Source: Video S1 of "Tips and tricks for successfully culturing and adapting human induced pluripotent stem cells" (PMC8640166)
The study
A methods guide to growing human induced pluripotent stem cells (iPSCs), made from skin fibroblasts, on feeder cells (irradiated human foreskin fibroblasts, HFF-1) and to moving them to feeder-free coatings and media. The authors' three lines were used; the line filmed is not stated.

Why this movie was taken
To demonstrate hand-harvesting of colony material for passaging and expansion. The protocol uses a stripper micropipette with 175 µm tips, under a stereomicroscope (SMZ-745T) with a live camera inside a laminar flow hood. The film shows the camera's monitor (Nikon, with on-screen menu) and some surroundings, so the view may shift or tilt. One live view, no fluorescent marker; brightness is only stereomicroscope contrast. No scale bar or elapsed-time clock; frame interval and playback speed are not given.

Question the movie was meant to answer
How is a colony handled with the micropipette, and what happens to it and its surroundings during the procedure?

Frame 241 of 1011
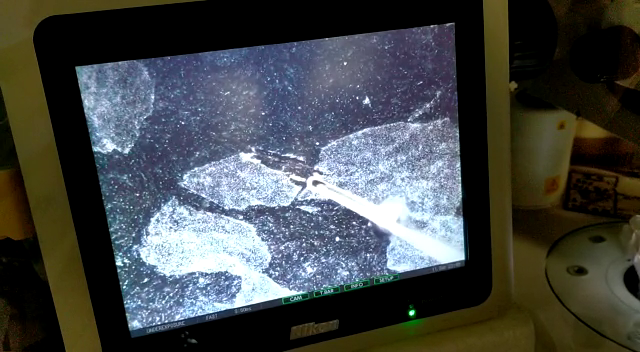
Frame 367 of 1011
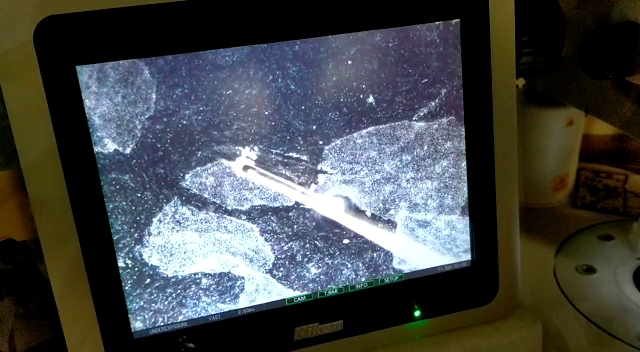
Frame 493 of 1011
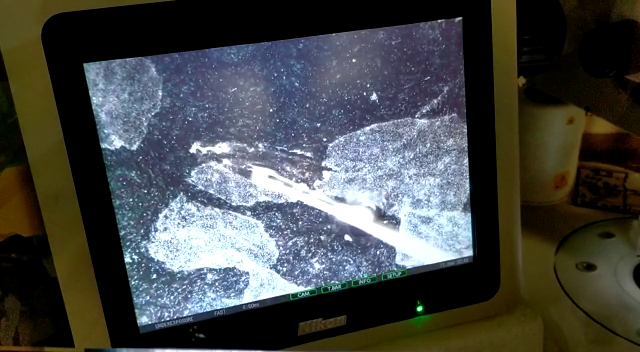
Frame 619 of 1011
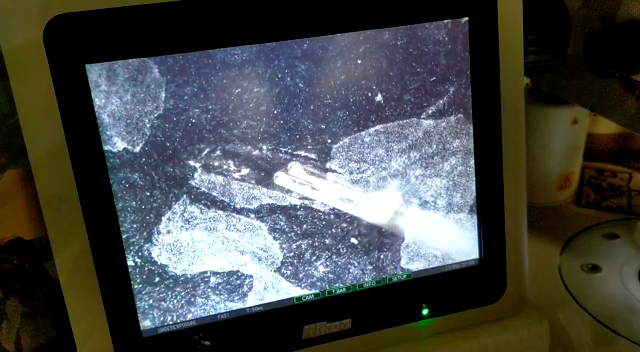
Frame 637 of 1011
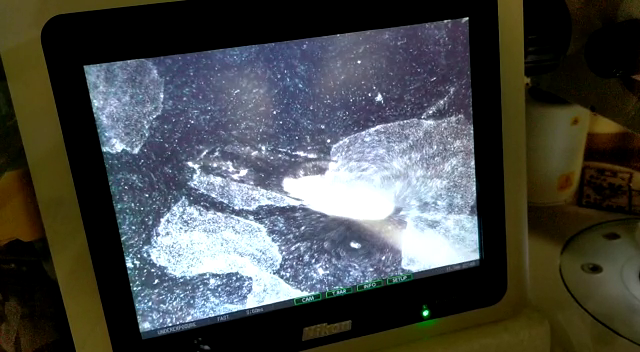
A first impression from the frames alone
The colony's rim seems to survive as a beaded strand while the sheet inside it is stripped. Seen: a broken, bright line remains roughly where the colony's upper margin lay at frame 1, while the band just inside becomes dark. Established: human pluripotent colonies can have large edge adhesions and a contractile actin ring at the periphery. Inference: the rim may be more strongly anchored than the interior, so tearing occurs just inside it. Alternatives are that the tip missed the outermost edge, or that the strand is a feeder or matrix ridge or redeposited scrapings.

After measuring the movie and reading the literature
Leftover colony edge: probably a missed strip
When one stem cell colony was scraped by hand, one short strip of its original edge stayed behind, probably because the narrow first stroke ran just inside it; the film cannot show whether the tip ever pressed on that strip, so a firmer grip at the edge is untested.

Does the border of an iPSC colony resist scraping while the sheet inside comes away? The decisive tests, tip contact, force and staining, cannot be run on this film. What follows is about one colony and one surviving strand.

I registered the movie to frame 1 using unmoved texture (median residual at most 0.43 px at printed frames) and laid the original outline over later frames. Part of the observation holds. Over about 25 px of the right upper margin, bright material stays within 5 px inside the original edge from the first stroke to frame 691, while the band 6-11 px inside falls from 0.76 to about 0.5. Its texture still resembles the unscraped colony (correlation 0.75 at 217, 0.72 at 661), so it is probably original edge. The large left clump is different: it lies 4-12 px outside the old margin, is pushed there in frames 399-409 and is gone by about 600. It is scrapings, as is the bead near x 250.

The simplest cause is stroke geometry. Stroke 1 begins in the notch between colonies, runs just inside the edge and exits near x 258-267, where the rim is missing; the strand lies outboard of its track. Strips of the same kind were left inside the colony in two of two places examined: between strokes 1 and 2 (peak 0.84 against 0.79 for the edge strand) and between tracks at 417-437. Leaving a strip therefore needs no special edge attachment.

Three measurements go against this reading. Both interior strips were removed later, but the edge strand survived a second overlap with the tool at 627-633 (up to 0.46 of its pixels). Where the sheet beside it was cleared, the rim was still bright in 33 of 75 columns at the end, against 5 of 46 for the reverse. In Video S2 the margin also kept slightly more bright pixels. All are confounded: top view does not show contact, interior strokes were repeated, scrapings piled up at the margin, and columns are not independent. The rim was lost in the other 42 of 75 columns, including 13 of 13 where stroke 1 exited, and no continuous strand remained in the one other movie.

Edge adhesions in human pluripotent colonies are published (PMC6802214), as is the variability of hand scratches (PMC10464081). Neither shows a leftover colony rim in the passages read. The source paper's five figures and the passages I read do not mention one. I conclude: a real short edge strip, probably missed by the first stroke, plus displaced scrapings. Stronger anchoring is not supported here, but it is not excluded.

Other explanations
(1) Rim more strongly anchored, tearing just inside it: about 15%. For: points (a) and (b) above; large edge adhesions are published. Against: equal strips were left inside the colony; the rim was lost in 42 of 75 cleared columns at 671-691, including all 13 at x 258-281, where stroke 1 exited; no continuous strand in mmc2 (0 of 1).
(2) Redeposited scrapings: shown for the left clump and the bead near x 250, and may explain the bright rim at x 240-258; about 5% for the right strand, which keeps place and texture.
(3) Feeder or matrix ridge: about 3% for the right strand; colony-bright before scraping (0.67 against 0.39), but cell identity is unstained.
(4) Registration or display artefact: about 2%; residuals are subpixel.

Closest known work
PMC6802214 (opened by keyword), nearest for the proposed mechanism: feeder-free human pluripotent colonies have an actin ring and large, stable edge focal adhesions, with strong traction cited from Närvä 2017 (not found in search 21). Same: edge differs from centre. Differs: no scraping, no retained rim, no feeders.
PMC10464081 (opened by keyword), nearest for the ordinary explanation: hand scratches with pipette tips vary between wells (543.0 ± 153.0 µm with 200 µL tips) and debris on its wounding pin may make scratches inefficient. Differs: confluent layers, no colony edge or leftover strip in the passages read.
PMC5428320 (opened by keyword): deviated central hiPSC detach after an E-cadherin blocker. Differs: chemical and cell-state cause.
Left as new: only this one example of a missed edge strip, of little general weight.

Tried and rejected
My first draft said that most of the edge crossed by strokes was removed. The column count gives only 42 of 75 lost where the adjacent sheet was cleared, and a looser count (rim maximum below 0.55) gives 43 gap columns of 126 at 661; the sentence was dropped and the anchoring rival raised. Otsu margin and low crop replaced by threshold 0.5. Saturated-pixel tool coverage cannot separate contact from overlap. Tool-width profiles were broken by the dark bore. Interior control by columns (5-9 px cleared, 10-14 px kept: 10 of 38, 5 of 69, 27 of 82, 19 of 75) was not used as a match, because deeper columns may be unscraped or under the tool. The mmc2 rim score was confounded by debris.

